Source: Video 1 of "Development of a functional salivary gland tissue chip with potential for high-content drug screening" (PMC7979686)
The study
The authors partly digest salivary glands into small multicellular clusters (20-100 µm; acinar cell clusters and intercalated ducts, "AIDUCs", with some other duct fragments). They trap these in a PEG hydrogel that cell-made matrix metalloproteinases can degrade, inside arrays of spherical cavities ("microbubbles", MBs) moulded in transparent PDMS, and test whether the tissue can be cultured and used for drug and radiation testing.

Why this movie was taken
It is part of the basic description of the culture. The text cites it with clusters from submandibular glands of adult female C57BL/6J mice; the caption does not state the species. It is a single greyscale panel that appears to be brightfield, with no fluorescent marker. Several MBs are seen from above as round, dark-rimmed wells holding gel and clusters. MB openings are 200 µm, the widest diameter about 320 µm, and the mould pits are 600 µm apart. The movie covers 4 days in 25 frames; the frame interval is not stated, and the frames shown have no clock or scale bar.

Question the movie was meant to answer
What do the clusters inside each microbubble do over the first days of culture?

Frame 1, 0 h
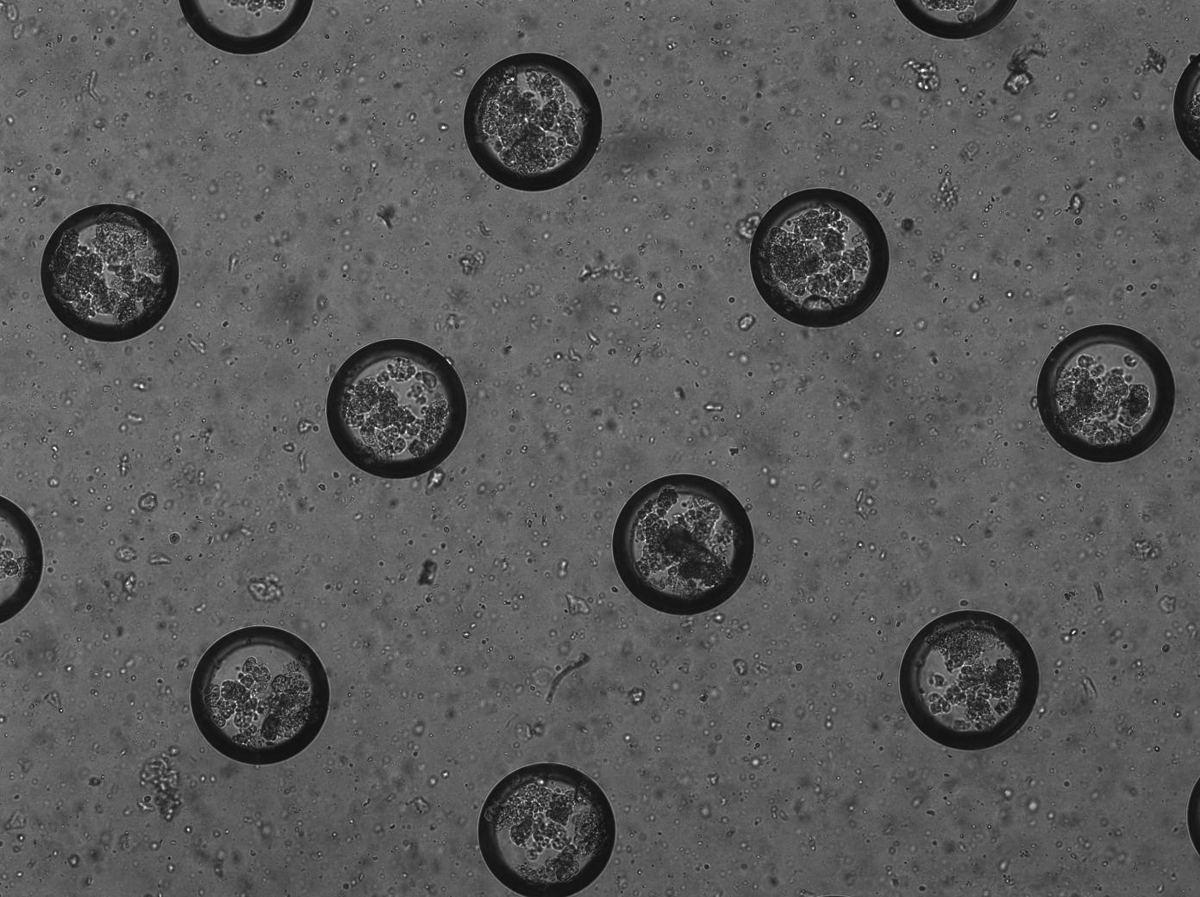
The submandibular gland makes saliva in acini, berry-shaped groups of secretory cells packed with granules. In the intact gland, acinar cells secrete fluid and protein into a shared lumen, myoepithelial cells squeeze them, and intercalated ducts drain them. Partial digestion has cut this tree into AIDUCs, which probably keep many of their cell-cell junctions but have lost much of their stroma, nerves and blood supply. Each microbubble confines a handful of these pieces in a gel that they can remodel only by cutting it with their own metalloproteinases, so the movie asks whether neighbouring clusters stay apart, merge, round up or die.

At the start the tissue is freshly seeded and not yet reorganised. Each cavity holds many separate, lobed clusters whose rounded, grape-like outlines fit acini, with clear gel between them. Their coarse, dark texture probably comes from light-scattering secretory granules and stacked cells, although brightfield cannot prove cell identity or viability. Loading is uneven: some cavities are nearly filled, while others have open gel along one side, so clusters start with different numbers of touching neighbours. Single cells and fragments scattered between cavities are probably leftovers of digestion and seeding.

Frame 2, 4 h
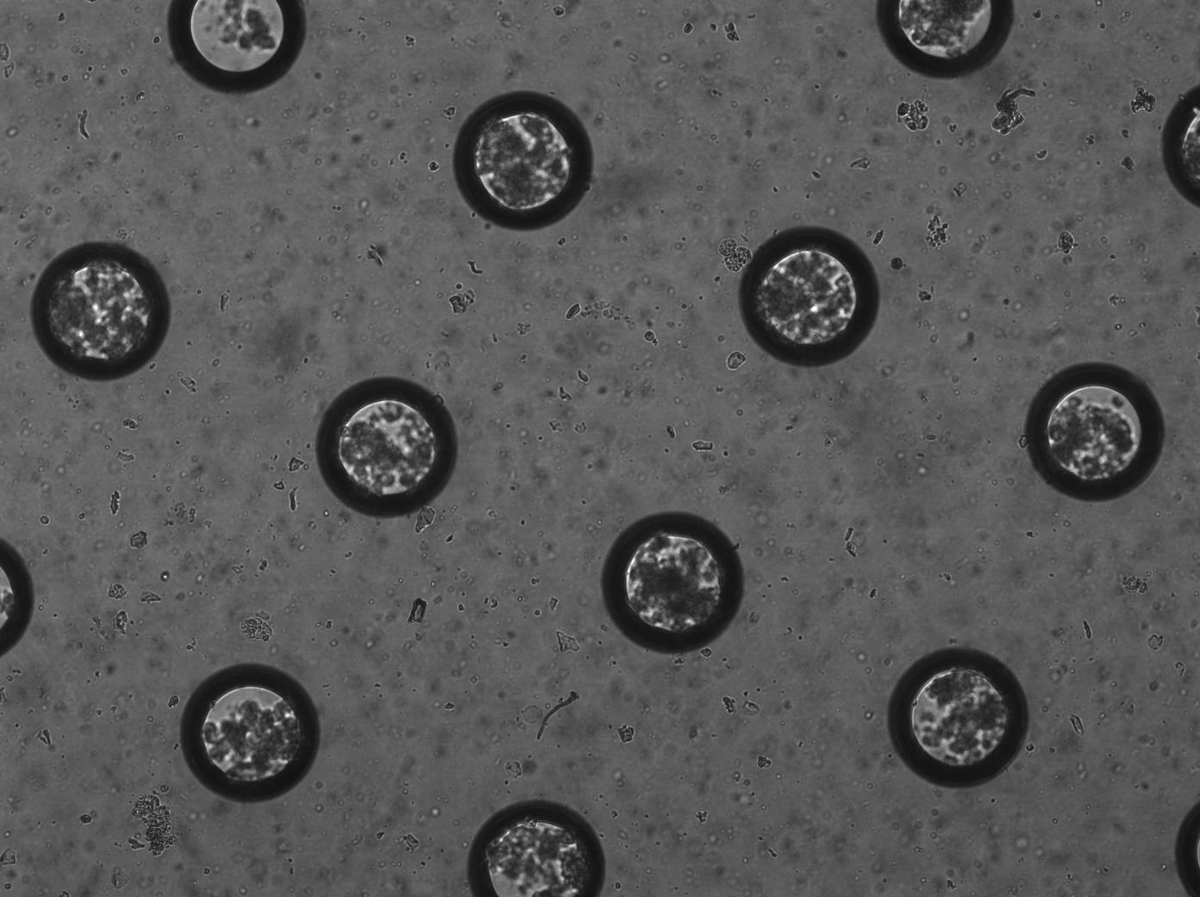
The clusters keep their overall layout in the first 4 hours, and any finer reorganisation is hidden. The focal plane has moved to the chip surface, so the blurred lobes inside the cavities cannot be read as merging, swelling or death. What can still be compared is the layout: the less filled cavities keep their crescent of open gel on the same side, and the densest cavity keeps its large dark central mass. The clusters have therefore not spread widely into free gel or drawn together into one body, which fits a gel that still holds most of them in place.

This also fits tissue that is probably still recovering from digestion, restoring surface adhesion proteins and junctions. Merging would also require the tissue to deform or cut the gel between neighbours, although neither is visible here. Outside the cavities, one lobed cluster does move: it comes off the rim of the cavity it touched by roughly 15-20 µm and now shows three lobes, while single fragments around it keep their places. It may be less firmly held than the clusters inside, so passive drift is as likely as crawling.

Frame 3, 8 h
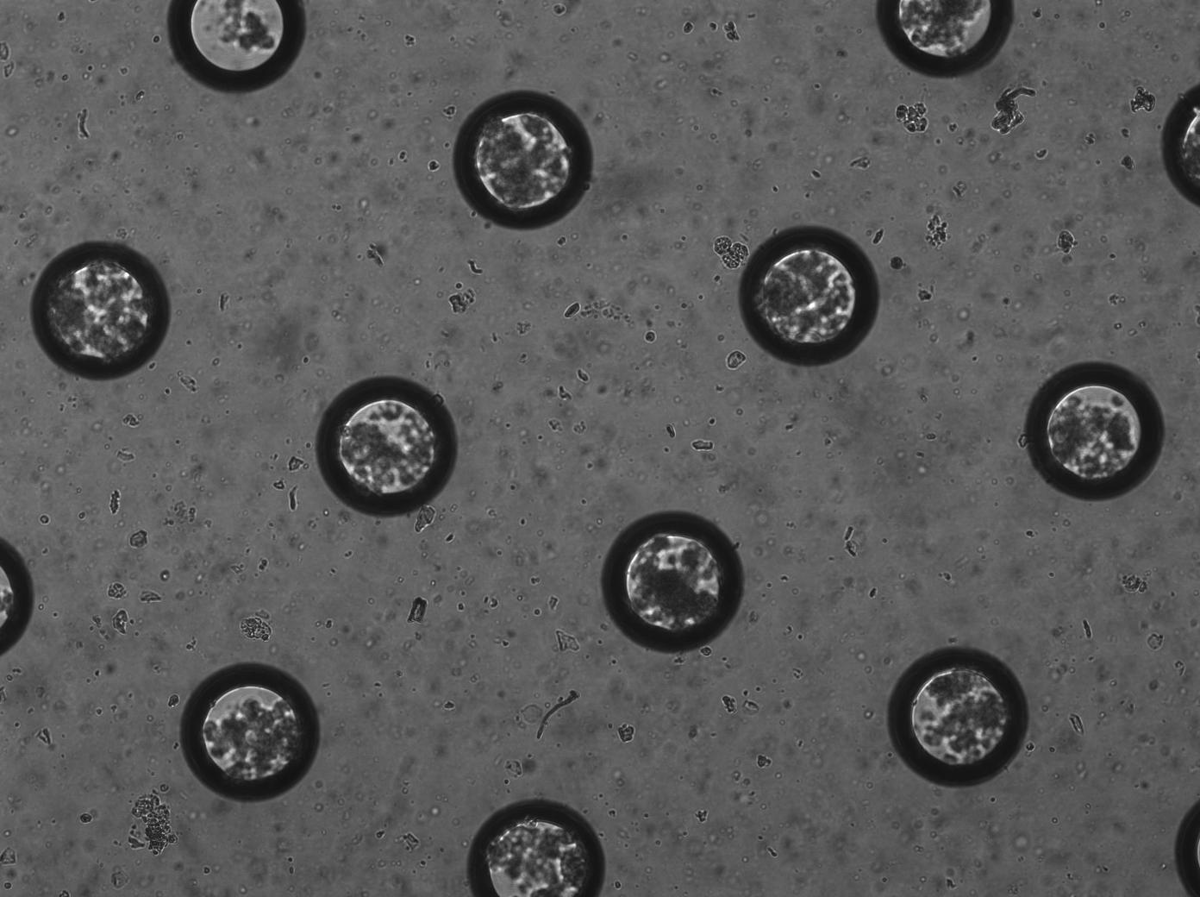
The clusters are starting to rearrange, the first reorganisation that is visible. Although the cavities are still out of focus, the focal plane has not moved since 4 h, so the two frames can be compared directly. In the most crowded cavity, clear gel opens above the central tissue mass and along its flank, where blurred tissue lay before. In another well-filled cavity, a gel pocket opens between a broad mass and the smaller lobes opposite it. A third crowded cavity also changes, while gel gaps in sparser cavities stay the same and nearby fragments do not change.

The likeliest reading is that cells already in contact pull together, through re-formed cadherin junctions and actomyosin tension, and so clear gel beside them. Sliding of loosely held clusters could look similar, and fusion cannot be confirmed. The lobed cluster outside moves about another 5 µm from its cavity; its lobes darken and separate more clearly without obvious shrinkage. The open gel crescents persist, so the tissue is tightening locally rather than invading free gel, and extensive metalloproteinase cutting need not have happened yet.

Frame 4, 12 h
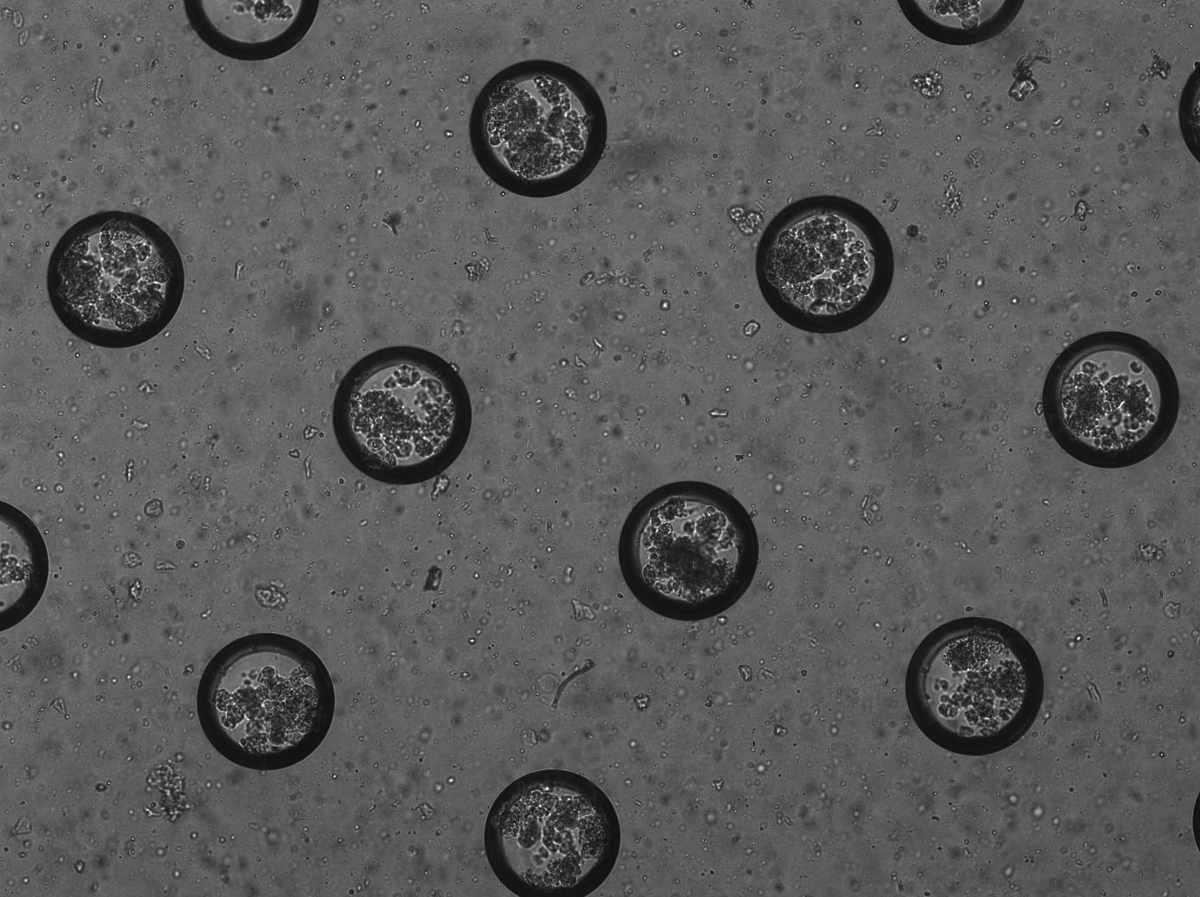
The clusters are still separate, lobed pieces of gland at 12 h, but the small gatherings seen at 8 h have lasted. With focus now inside the cavities, individual rounded lobes are distinct again, many with granular interiors and clear gel between them. In the most crowded cavity, lobes ring a dense, dark core across gel that was occupied at 0 h, and the gel pocket in another well-filled cavity also remains open. Because these gaps persist in a different focal plane, they are real openings between clusters rather than blur. The dark core itself could be joined tissue or clusters stacked in depth.

The open gel crescents keep their places, so the clusters have neither invaded free gel nor gathered into one body. The gel probably still holds most of them apart, and moves of a few tens of micrometres or less may need only contact tension and elastic yielding, without much metalloproteinase cutting. The lobes' intact outlines argue against widespread disintegration, but brightfield cannot show whether the cells are viable or still secretory.

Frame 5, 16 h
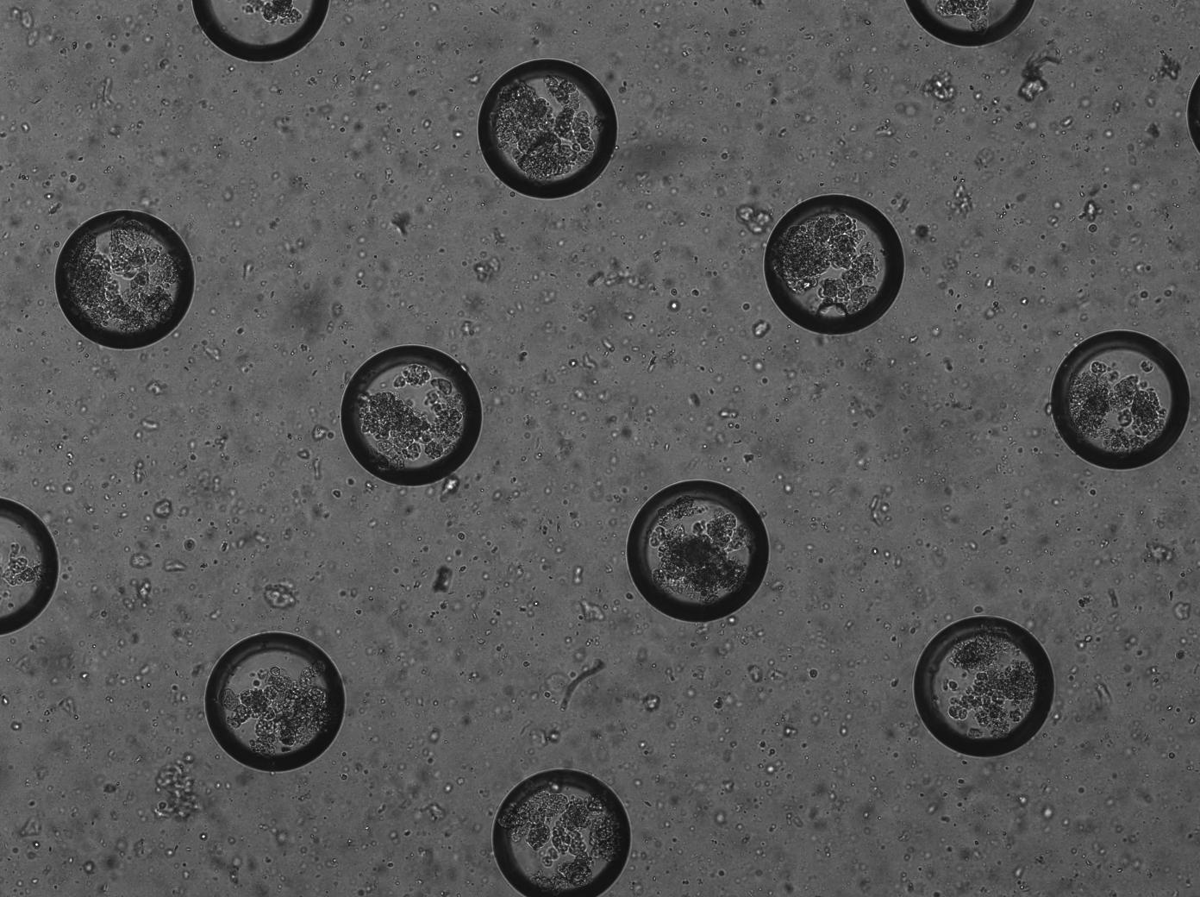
The clusters hold the small gains of the first 12 hours without clearly adding to them. In the cavity where lobes are easiest to follow, a broad granular mass still sits against one side and small lobes still face it across a gel gap that has not widened. In another well-filled cavity, the gel pocket that opened by 8 h remains clear between the broad mass and its neighbours. Early tightening therefore seems to have reached a temporary balance: cadherin junctions and actomyosin tension would pull touching acini together over short distances, and gel that has not been cut would resist more. Neither force nor cutting is visible here.

The focal plane has shifted slightly again, which changes how granular the lobes look but not where they lie. The open gel crescents remain, and the most crowded cavity keeps its dark core with separate lobes around it. No outgrowth into free gel is visible, and the clusters have not broken up into single cells, although their viability remains unknown.

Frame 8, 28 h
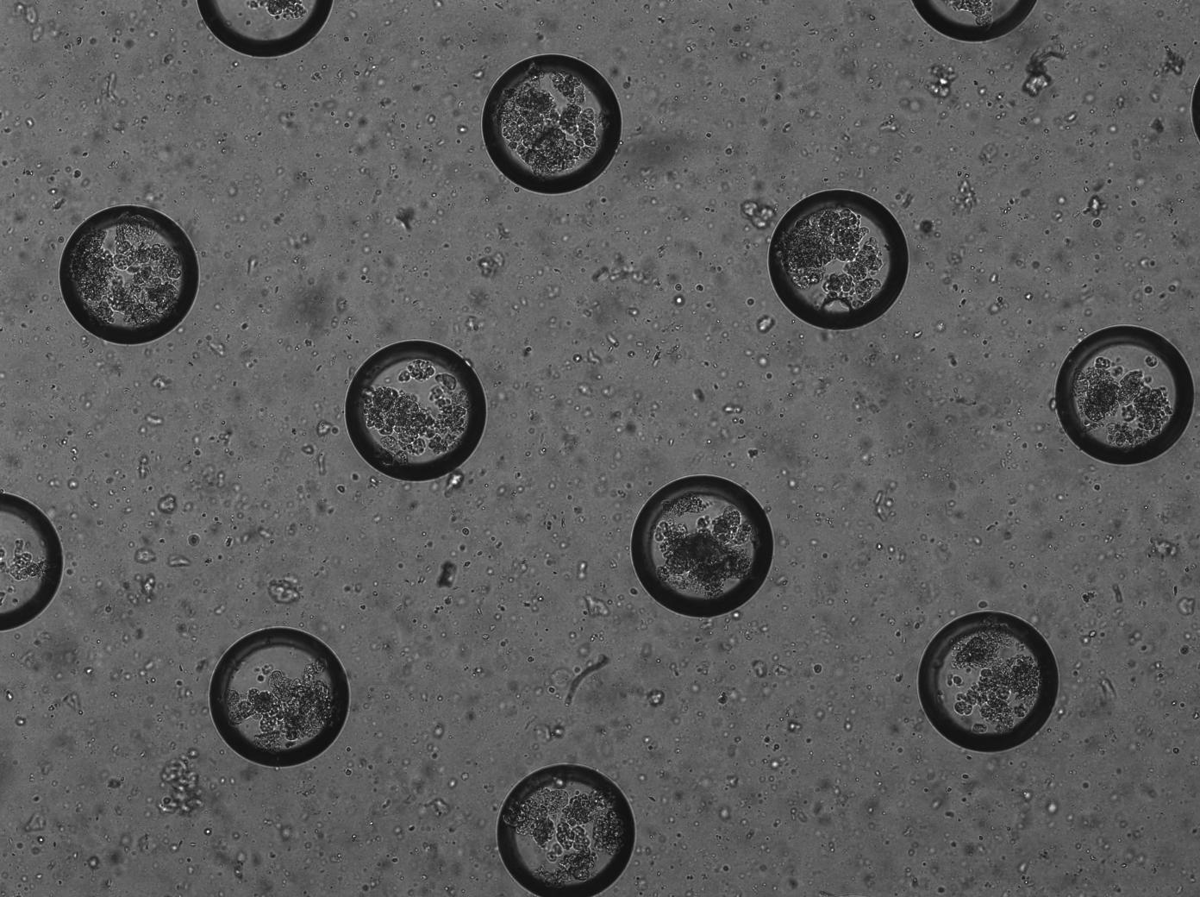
The clusters largely hold their arrangement through the first day, with no clear progress toward merging. In the cavity where lobes are easiest to follow, the small group across the open gel, its rounded neighbour and the broad granular mass opposite are all still recognisable at 28 h, with the same gel gap between them. The gel pocket that opened early in another cavity is also still clear. The most crowded cavity changes a little more: tissue at the core's flank fills part of a gel notch between 20 and 24 h, while the core and its surrounding lobes stay in place.

Isolated cells within the gel do not shift, which suggests that intact gel still supports the cavity contents, and that any metalloproteinase cutting is too limited or local to let most clusters join. Early local tightening has thus lasted but not grown into general gathering. The lobes neither spread nor break up into single cells, so contacts within each cluster probably persist. Stillness does not prove health, however: cells could be losing secretory granules or viability without changing these outlines.

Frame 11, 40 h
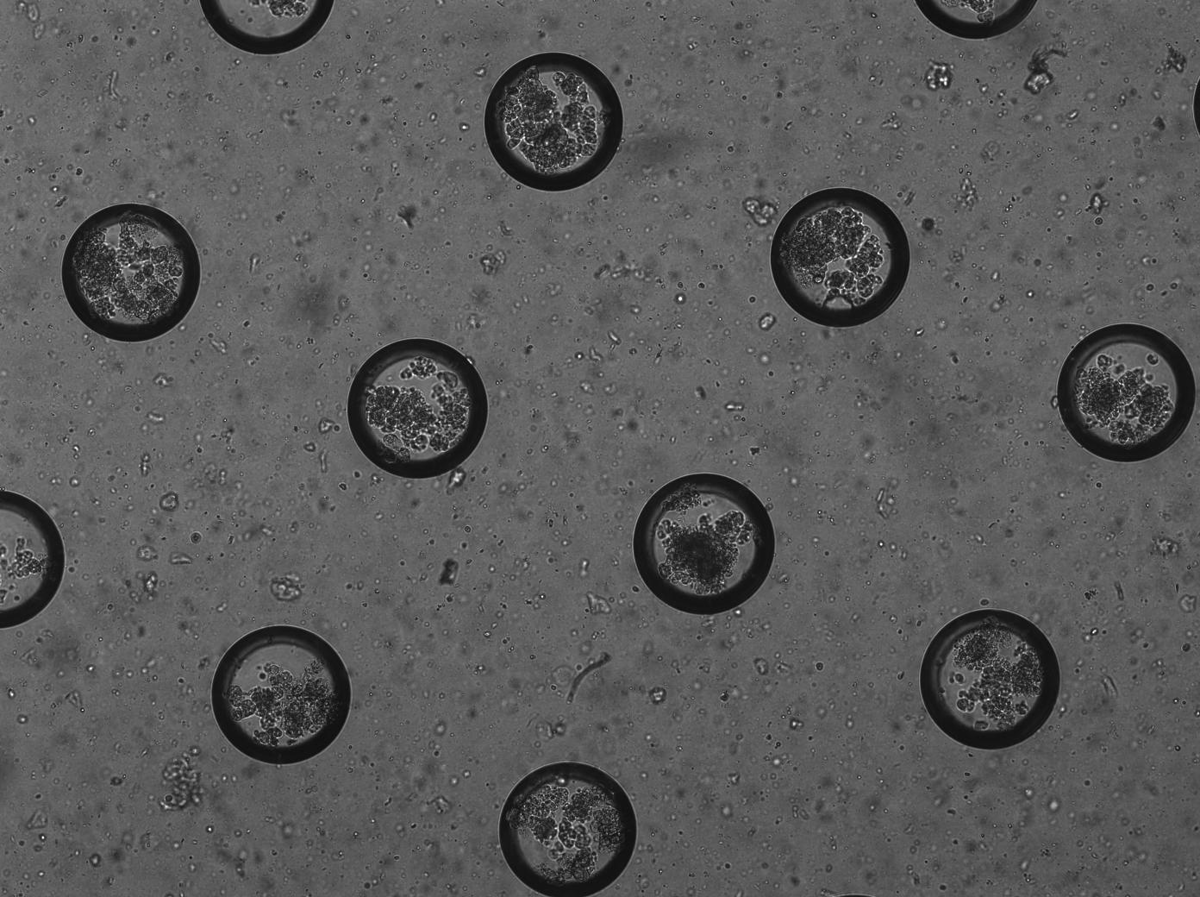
The tissue in the most crowded cavity is now contracting into a rounder body, the clearest rearrangement so far. Its dark core reached broadly toward the cavity wall at 28 h, then drew in stepwise by 40 h: its long spread falls by about 15%, its centre moves about 10 µm away from that wall, and clear gel opens along its flank. A granular group near the opposite wall stays behind across a gap, and lobes at the core's edge remain distinct. In another cavity, separate masses begin to draw toward a shared central gap, which narrows as gel clears beside the wall. Focus alone is unlikely to explain this, because the adjacent cavity keeps its cluster layout.

Cells that were already touching probably tightened through cadherin junctions and actomyosin tension, and crowding would supply more such contacts. The gel must have yielded or released the tissue locally, possibly through metalloproteinase cutting, so the restraint I inferred at 28 h no longer holds everywhere. Collapse of dying tissue could also look like this. Most other cavities keep their separate clusters and open gel, so the contraction is local.

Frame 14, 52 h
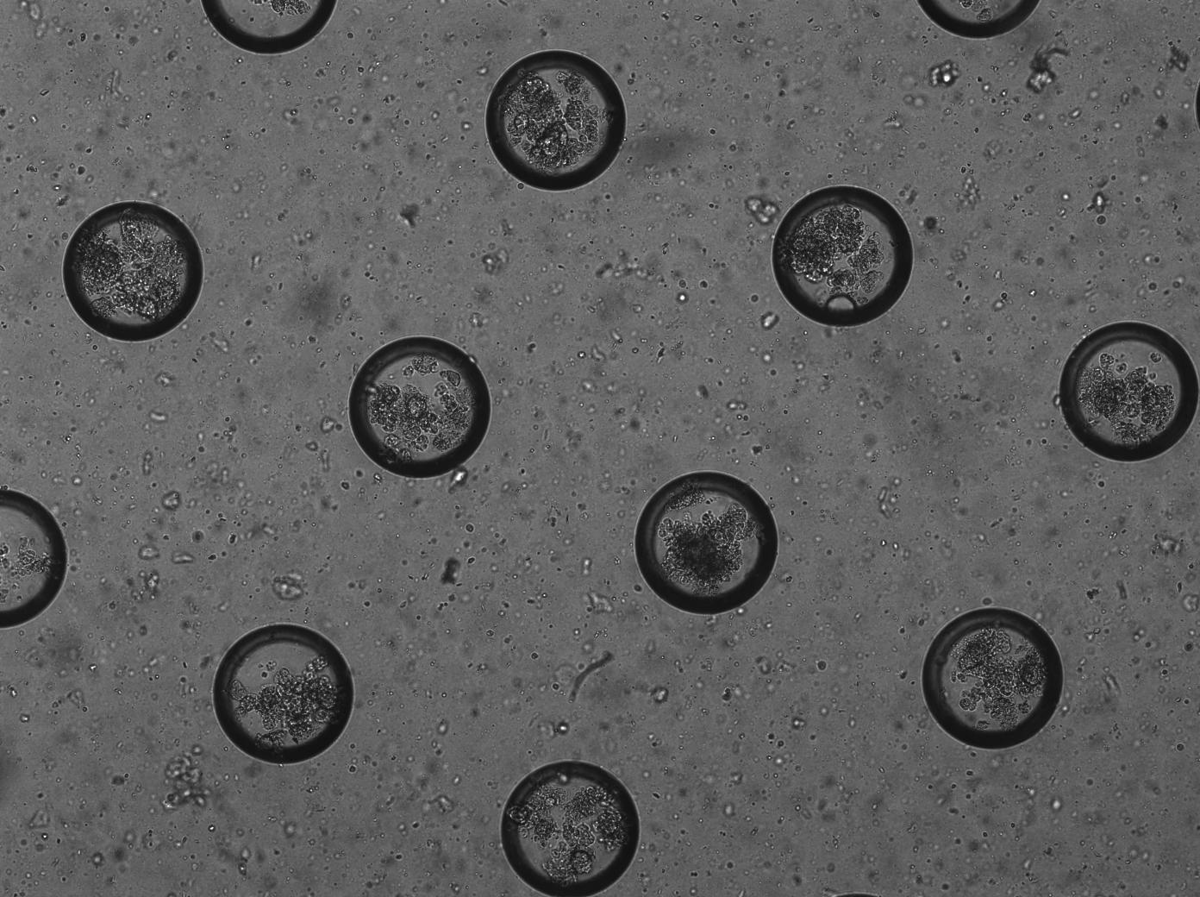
Some clusters are now turning into rounded bodies with a dark, ring-like outline, the first structures that were not there at seeding. They become distinct in several cavities between 48 and 52 h: one emerges within the broad granular mass of the easily followed cavity, about 30-35 µm across, and others appear inside tissue elsewhere. Cells at their surface may be pulling into a smooth, continuous layer through cadherin junctions and cortical tension, but brightfield cannot show polarity or a lumen. In another cavity, the separate masses close most of the central gel gap between 40 and 52 h, so they now touch in projection; whether they have fused is unknown.

The body in the most crowded cavity, by contrast, stops drawing in: its core and gel gap persist, so tension may be balanced there by gel that has not been cut. Between 44 and 48 h, crisp grape-like lobes become grainier in every cavity at once, with a small focus change, so that shared change is probably mainly optical. The rings are different: they appear in particular clusters and not in their neighbours.

